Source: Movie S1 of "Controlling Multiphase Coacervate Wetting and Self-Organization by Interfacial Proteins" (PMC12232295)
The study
The authors make cell-free coacervate droplets, used as models of biomolecular condensates, from UTP, poly-L-lysine (pLL) and oligo-L-arginine (R10), add proteins, and examine the effect on how the droplet phases are arranged. There are no cells in the movie.

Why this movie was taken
It is the basic time-lapse of adding the disordered protein α-synuclein (αSyn, 10.7 µM) to ready-made droplets. As prepared, a UTP/R10 core droplet sits inside a UTP/pLL shell droplet. Green is FAM-labelled R10, which is present in both phases; red is αSyn labelled with Alexa Fluor 647. Single-panel two-colour confocal overlay. For such experiments the droplets are loaded into a coated slide channel and the protein is introduced from one side. The printed clock runs from 00:00 to 05:00 (5 min; 61 frames, so about 5 s apart if evenly spaced). Scale bar 5 µm.

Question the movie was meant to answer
After αSyn is added, where does its signal appear over time, and does the arrangement or size of the two droplet phases change?

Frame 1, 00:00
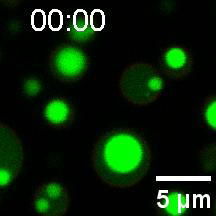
These droplets form by complex coacervation: negatively charged UTP condenses with two polycations, pLL and R10, into liquids that do not fully mix. In related systems, arginine-rich peptides bind nucleotides more strongly than lysine-rich ones, because guanidinium groups add stacking and hydrogen bonding to charge attraction. The UTP/R10 phase is therefore probably denser and costs more energy to expose to water, so the UTP/pLL phase wraps it. The balance of three interfacial tensions (core–shell, shell–water, core–water) sets this nesting. αSyn, with its lysine-containing amphipathic N-terminal region and acidic C-terminal tail, could coat an interface, enter either phase or compete for the polycations, and any of these could shift that balance.

At 00:00 the nested arrangement is intact. FAM-R10 is concentrated in round cores and present at a lower level in the surrounding shells, with a sharp boundary confirming two coexisting liquids. The largest complete droplet is about 5 µm across with a core of about 3.4 µm. Many cores sit off-centre, some close to the shell's edge, and one shell holds two unfused cores. αSyn has only begun to arrive: its signal is a very faint rim where the shells meet the surrounding solution, with none distinguishable in the cores.

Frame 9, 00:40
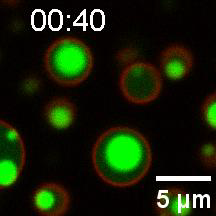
ΑSyn is accumulating at the shell–water boundary, the first surface it meets. Its faint rims have strengthened steadily into thin, continuous rings around the in-focus droplets by 00:40, about five times brighter than at the start and far brighter than the αSyn in the surrounding solution, with no matching ring around the cores and no clear signal inside them. Diffusion across a micrometre-scale liquid shell would normally take far less than 40 s, so the sharp ring suggests interfacial binding or very slow entry rather than free partitioning. In lysine–ATP coacervates full-length αSyn also gathers at the interface, while a version without its acidic C-terminal tail stays out (PMC10942789), so the tail probably holds αSyn to pLL-rich surfaces here. The still-brightening ring partly reflects αSyn that is only now arriving in solution. The broader αSyn signal in some smaller droplets may come from shell surface cut off-centre.

The nesting persists: the largest droplet stays about 5 µm across, with little change in its core. In other droplets the cores change position, by wandering through the shell liquid or because the whole droplet turns. The two-core droplet now shows one larger core, perhaps after fusion, although one may have left the focal plane. Any loss of shell–water tension is not yet enough to rearrange the phases.

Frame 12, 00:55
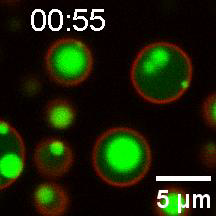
The αSyn-coated droplets still coalesce, so the coat is not acting as a stabilising skin. Two neighbouring droplets touch by 00:50, and by 00:55 a single round shell about 5.5 µm across has replaced them, enclosed by a continuous αSyn ring. Shell–water tension therefore still drives fusion and rounding within about 5 s, and the surface αSyn must be mobile enough to reseal. The merged shell is larger than the two visible sections would predict, so one may have been cut off-centre, or another droplet may have joined.

Inside it, two R10-rich cores sit against each other unfused. They probably lag because a film of shell liquid must drain between them, and perhaps because UTP/R10 is more viscous. A small R10-rich body lies at the shell's rim, and other cores touch their shell edges, but these contacts may be only wandering or overlap in depth.

In the largest undisturbed droplet, core and shell keep their sizes and αSyn stays at the outer surface, so the nesting holds.

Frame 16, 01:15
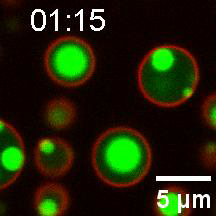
R10-rich cores are gathering at the αSyn-coated shell–water boundary, although none has clearly broken out. In the recently merged droplet, a single sharp core about 2 µm wide replaces the touching pair by 01:00, and by 01:15 it lies against the inner side of the αSyn ring. A diffuse R10 patch is still visible in the shell beside it at 01:15, so the second core has more probably left the focal plane than fused. One or two small R10-rich bodies stay at the rim, apparently shifting along it, which makes the chance contact suggested earlier less likely.

αSyn probably lowers the cost of core contact with the coated surface, so cores that reach it tend to stay. Ordinary confinement could also keep them near the edge, and several were off-centre from the start. In one small droplet, αSyn on the outward face of its core is about twice as bright as the droplet's own blurred ring, an early hint of preference for the core surface, although overlap in depth could contribute.

The rings continue to strengthen as αSyn in the surrounding solution rises. The largest intact droplet keeps its core and shell sizes, so nesting still dominates.

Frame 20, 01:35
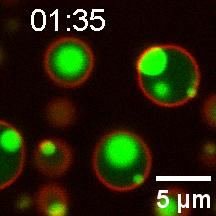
R10-rich cores are starting to take over part of the droplets' αSyn-coated outer surface, so full nesting is giving way to partial engulfment. A small droplet leads: by 01:20-01:25 its core carries an αSyn cap about twice as bright as the droplet's own ring. Another small droplet, arriving at 01:30, has αSyn along its core's outward face and shell mainly on the other side. By 01:35 it has apparently fused with the merged droplet. The core there has grown from about 2.0 to 2.5 µm, as expected if the two cores joined, and it now bulges the outline under an αSyn-coated cap; the incoming core may have brought its exposed face with it. αSyn probably lowers core–water tension enough to make exposure affordable, though a thin shell film below the resolution limit could remain. Small droplets may go first because their cores have less distance to wander.

The merged droplet's second core has returned, so it had left focus rather than fused.

The largest intact droplet's core moves about 1 µm off-centre by 01:35 but still has no αSyn cap, and its shell size barely changes, so it is displaced while still nested. A small R10-rich body also appears near its rim.

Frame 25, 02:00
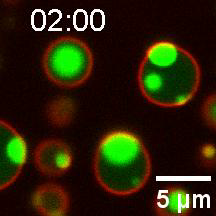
The droplets are moving from full nesting to partial engulfment, now including the largest intact one. αSyn appears on its core's outward face by 01:40-01:45 and builds into a bright cap by 02:00. Because the cap grows over tens of seconds on a core already at the edge, this is breakout rather than a hidden cap turning into view. The core flattens from nearly round to a lens about 3.4 by 2.8 µm, and the droplet lengthens from about 5.6 to 6.1 µm. The merged droplet's core also bulges further, with kinks where core, shell and water seem to meet, so an intact shell film over it is now less likely.

αSyn is brighter on these caps than on the shell ring, suggesting that it favours the core–water interface. By lowering that tension, it probably makes exposure cheaper than keeping the core wrapped. At 01:50 the largest droplet's cap is still as thin as the shell ring, but by 02:00 its signal reaches deeper into the core, the first sign of entry. The merged droplet's interior core stays round and uncapped.

The merged droplet's capped core, interior core and rim body change position together, so the whole droplet is probably turning. One droplet still looks concentric, though its core could be exposed above or below focus.

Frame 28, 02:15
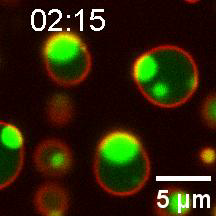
Partial engulfment now reaches the last complete droplet that looked concentric. Its core is still centred at 02:05, off-centre by 02:10, and at 02:15 forms a bulging lens about 3 µm wide under a bright αSyn cap, with shell liquid gathered on the other side. The cap appears almost fully formed within about 5-10 s, faster than on the largest droplet, so the droplet probably turned and brought an already exposed core into view. Late breakout remains possible.

In the merged droplet, the capped core, interior core and small rim body all circle the same way by roughly 45-55°, as expected if the whole droplet rotates. Brownian rotation or gentle flow could turn a droplet this far. The interior core stays round and uncapped.

The largest droplet keeps its capped lens, with clearer kinks where the phases meet. It lengthens a little more while narrowing, and αSyn on the exposed face is still brightening, so the tensions are probably still shifting rather than settled at a new balance.

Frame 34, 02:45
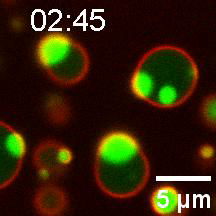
Partial engulfment is deepening. In the droplet that most recently lost its concentric look, the core now protrudes under a broad αSyn cap and the droplet lengthens toward a two-lobed shape, though some of this could be rotation into view. The largest droplet changes less, with a sharper notch where core, shell and water meet. αSyn is still rising in the surrounding solution, so the tensions may still be shifting as it accumulates. The cap's peak brightness has stopped rising, yet αSyn signal about 1 µm below it has nearly doubled since 02:15, while the same depth beneath the shell ring stays dark; αSyn is probably entering the exposed core.

In the merged droplet, the capped core, interior core and rim body again circle the same way by roughly 20-40°, supporting whole-droplet rotation. The capped core fades at 02:40 and returns at 02:45, so it briefly left focus. The interior core nears the rim but stays round and uncapped, so proximity alone does not produce a cap.

A small droplet's core shifts from an apparently internal position to a protruding, αSyn-coated one between about 02:25 and 02:45, by breakout or rotation. An R10-rich body ringed by αSyn also comes into focus, probably an exposed core seen end-on.

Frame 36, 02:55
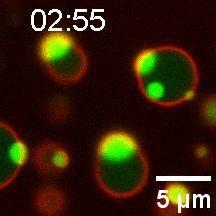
ΑSyn is probably continuing to enter the exposed R10-rich cores as well as coating them. On the largest droplet, the αSyn overlap spreads from a rim into a thicker crescent, while the side facing the shell stays αSyn-poor. The two-lobed droplet shows the same thing, with αSyn covering much of its core. Entry from the water-facing side, perhaps slowed by binding to UTP/R10, would give this gradient. The core edges soften in this frame and the sections shrink, so tilt or defocus exaggerates the jump, but the crescent had been deepening for about a minute. The end-on core's ring becomes a more even αSyn signal, but that body also shifts and may now be cut nearer its cap.

In the merged droplet, the capped core, interior core and rim body circle together by roughly 40-50°, now back the other way, and the capped core dims and returns. A reversal fits random tumbling better than steady flow. The interior core stays round beside the coated rim, with no more αSyn than the solution outside, which suggests that loading needs exposure. The small rim body now protrudes with αSyn, by emergence or by turning into view.

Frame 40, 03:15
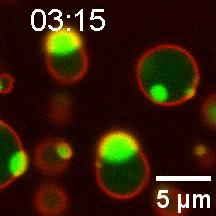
Partial engulfment persists and αSyn continues to work its way into the exposed cores. On the largest droplet the outer crescent is a little weaker than in the softened view at 02:55, so defocus had exaggerated it there. Deeper in the core, nearer the shell, αSyn has risen by roughly 40% since 02:55, and the two-lobed droplet shows a similar rise. The cap itself is no brighter and the shell interior remains αSyn-poor, so slow passage inward from the water side fits better than a thicker coat. The two-lobed droplet turns until its core points a different way, so part of its change could be orientation. On the edge droplet the outer half of the sharply focused core also overlaps with αSyn.

In the merged droplet, the capped core fades steadily until nearly gone by 03:15, leaving a round outline. The remaining core does not grow, so fusion is unlikely; the capped core has probably left focus. The other core and rim body barely shift, suggesting tilt about an axis near both, or that the capped core slid by itself over the fluid surface. The interior core stays round and uncapped after about 45 s near the rim, perhaps because a shell film still separates it from the water.

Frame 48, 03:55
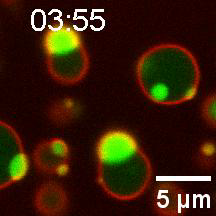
The droplets hold partial engulfment while the exposed R10-rich cores take up more αSyn. About 1.5 µm below the cap, its signal rises by a further third or so in both the largest and the two-lobed droplets, with little change in cap brightness, and the side facing the shell remains poorest. This supports slow entry from the water side, although signal from the cap above or below focus adds to it. The edge droplet's core shows the same gradient but no clear advance.

The two-lobed droplet rocks by roughly 20-30° and back without changing shape, so its exposed core is a real arrangement, not just one view. The largest droplet tilts slightly and its notch sharpens on one side, with little size change. αSyn in the surrounding solution is now close to levelling off, so supply is no longer the main thing changing.

In the merged droplet, the capped core does not return; a faint R10 patch may be part of it out of focus. The interior core remains uncapped. A smaller droplet now shows two separate αSyn-associated R10-rich bodies; one vanishes at 03:50 and returns by 03:55, consistent with rotation rather than fusion.

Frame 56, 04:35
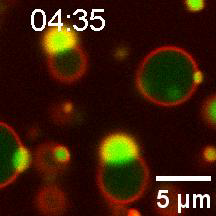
Partial engulfment continues to deepen, and αSyn probably keeps lowering the cost of exposing UTP/R10 to water relative to UTP/pLL contact. The largest droplet's core is now more dome-like, with notches on both sides and a flatter core–shell boundary, while overall size changes little. The edge droplet's core protrudes further, though rotation may contribute. αSyn overlaps more of the exposed cores and least of their shell-facing sides, and it creeps upward there until 04:25 although αSyn outside has levelled off, supporting slow entry from water. At 04:30 the overlap jumps in the largest and two-lobed droplets together while their core sections shrink and soften. That jump is probably a focus shift rather than sudden uptake.

In the merged droplet, the interior core, rim body and faint R10 patch circle together, about 35° within the first 5 s. The patch, with αSyn at its rim, is therefore probably the missing capped core below or above focus, making independent sliding less likely. The rim body comes to stand out as an αSyn-coated bead, by emergence or by rotation. The interior core fades from 04:20 without gaining αSyn, so it probably leaves focus rather than dissolving.

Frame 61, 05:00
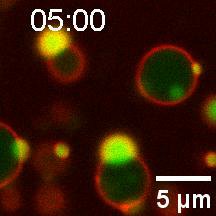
By five minutes αSyn has moved the droplets from nested to partially engulfed, with the exposed R10-rich cores and the shells now as adjoining lobes. A small droplet passing through focus has the same form, its αSyn signal strongest on the core's water-facing side.

In the two-lobed droplet, αSyn overlap now spans nearly the whole core even while the core–shell boundary is visible, and it thickens inward on the largest droplet but stays weakest beside the shell. This fits slow αSyn entry into UTP/R10 from water, although core sections are smaller and softer than before 04:30, so part of this late rise is a change of focus.

At 04:40 an R10-rich body, probably another droplet's exposed core, docks on the largest droplet's shell with a broad base. It holds there through 04:45, then shrinks to a faint patch with bright αSyn at the contact by 05:00. In a companion movie of this study, exposed cores attach to neighbouring shells in this way and link droplets into chains. The body is cut by the field edge and loses focus, so fusion or drift remain possible.

The merged droplet's interior core partly brightens again, still round and uncapped, as expected if it had left focus rather than dissolved. Persistent nesting beside a coated rim suggests that rearrangement requires core exposure, not just αSyn on the shell.

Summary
UTP condenses with R10 and pLL into two immiscible liquids, and the balance of three interfacial tensions sets their arrangement. At 00:00 the UTP/pLL phase wraps the UTP/R10 cores. Added αSyn first adsorbs to the shell–water boundary, forming continuous rings by 00:40, and its level in solution keeps rising until about 04:00. The coated droplets stay liquid: two fuse and round up within about 5 s at 00:50–00:55. Cores gather at the coated edge by 01:15, and αSyn caps appear on the cores of small droplets from 01:20–01:25 and on larger bulging cores from 01:35. By 02:00–02:15 the larger droplets are partially engulfed, with exposed core on one side and shell on the other. This deepens until 05:00, when several droplets have two lobes meeting at a notch and αSyn overlaps much of the exposed cores. αSyn probably lowers core–water tension more than shell–water tension, so exposing the core becomes affordable. At 04:40 an R10-rich body docks on the largest droplet's shell. Some small droplets, and the fused droplet's interior core, are harder to classify because whole droplets tumble through focus.

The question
The movie answers the arrangement question clearly. αSyn appears first as a shell–water ring (00:40, 01:15), then as brighter caps on exposed cores (01:25–02:15), then progressively deeper in those cores (02:00–04:25); shell interiors stay αSyn-poor. Nesting gives way to partial engulfment (compare 00:00, 02:15 and 05:00).

Size is answered only partly. Up to 04:25 the largest droplet lengthens from about 5.6 to 6.7 µm and narrows from about 5.5 to 4.8 µm, and its core goes from round to a lens about 3.4 by 2.7 µm. If it is symmetric about its long axis, its volume falls by roughly 10–15%, mostly shell, which tilt or focus could explain. So the change is mainly reshaping. A single focal plane, late contact with another body and the absence of a buffer-only control leave volume changes and specificity to αSyn unproven.

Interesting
1. αSyn probably enters UTP/R10 slowly from the water side. On the largest droplet its signal 1.5 µm below the cap rises about fivefold from 02:00 to 04:25, while cap brightness stays flat and the same depth beneath the shell ring stays dark. Fairly sure of the rise, moderately sure of entry, since out-of-plane cap signal adds to it; the extra jump at 04:30 is probably focus. Test: z-stacks with separate channels, and half-core photobleaching.

2. One interior core stays round near a coated rim from 02:30 to 05:00, with no αSyn above the level in solution. A thin shell film may have to rupture before a core is exposed. Fairly sure it lacks a cap, unsure of the film. Test: push cores to the rim with optical tweezers, and image in 3D.

3. Lobes keep separating after breakout, as on the largest droplet from 02:00 to 04:25. Tensions may shift as αSyn accumulates, rather than reaching balance at breakout. Moderately sure; slow viscous relaxation or rotation could contribute. Test: contact angles in 3D across αSyn doses, longer recordings, and αSyn lacking its acidic tail.

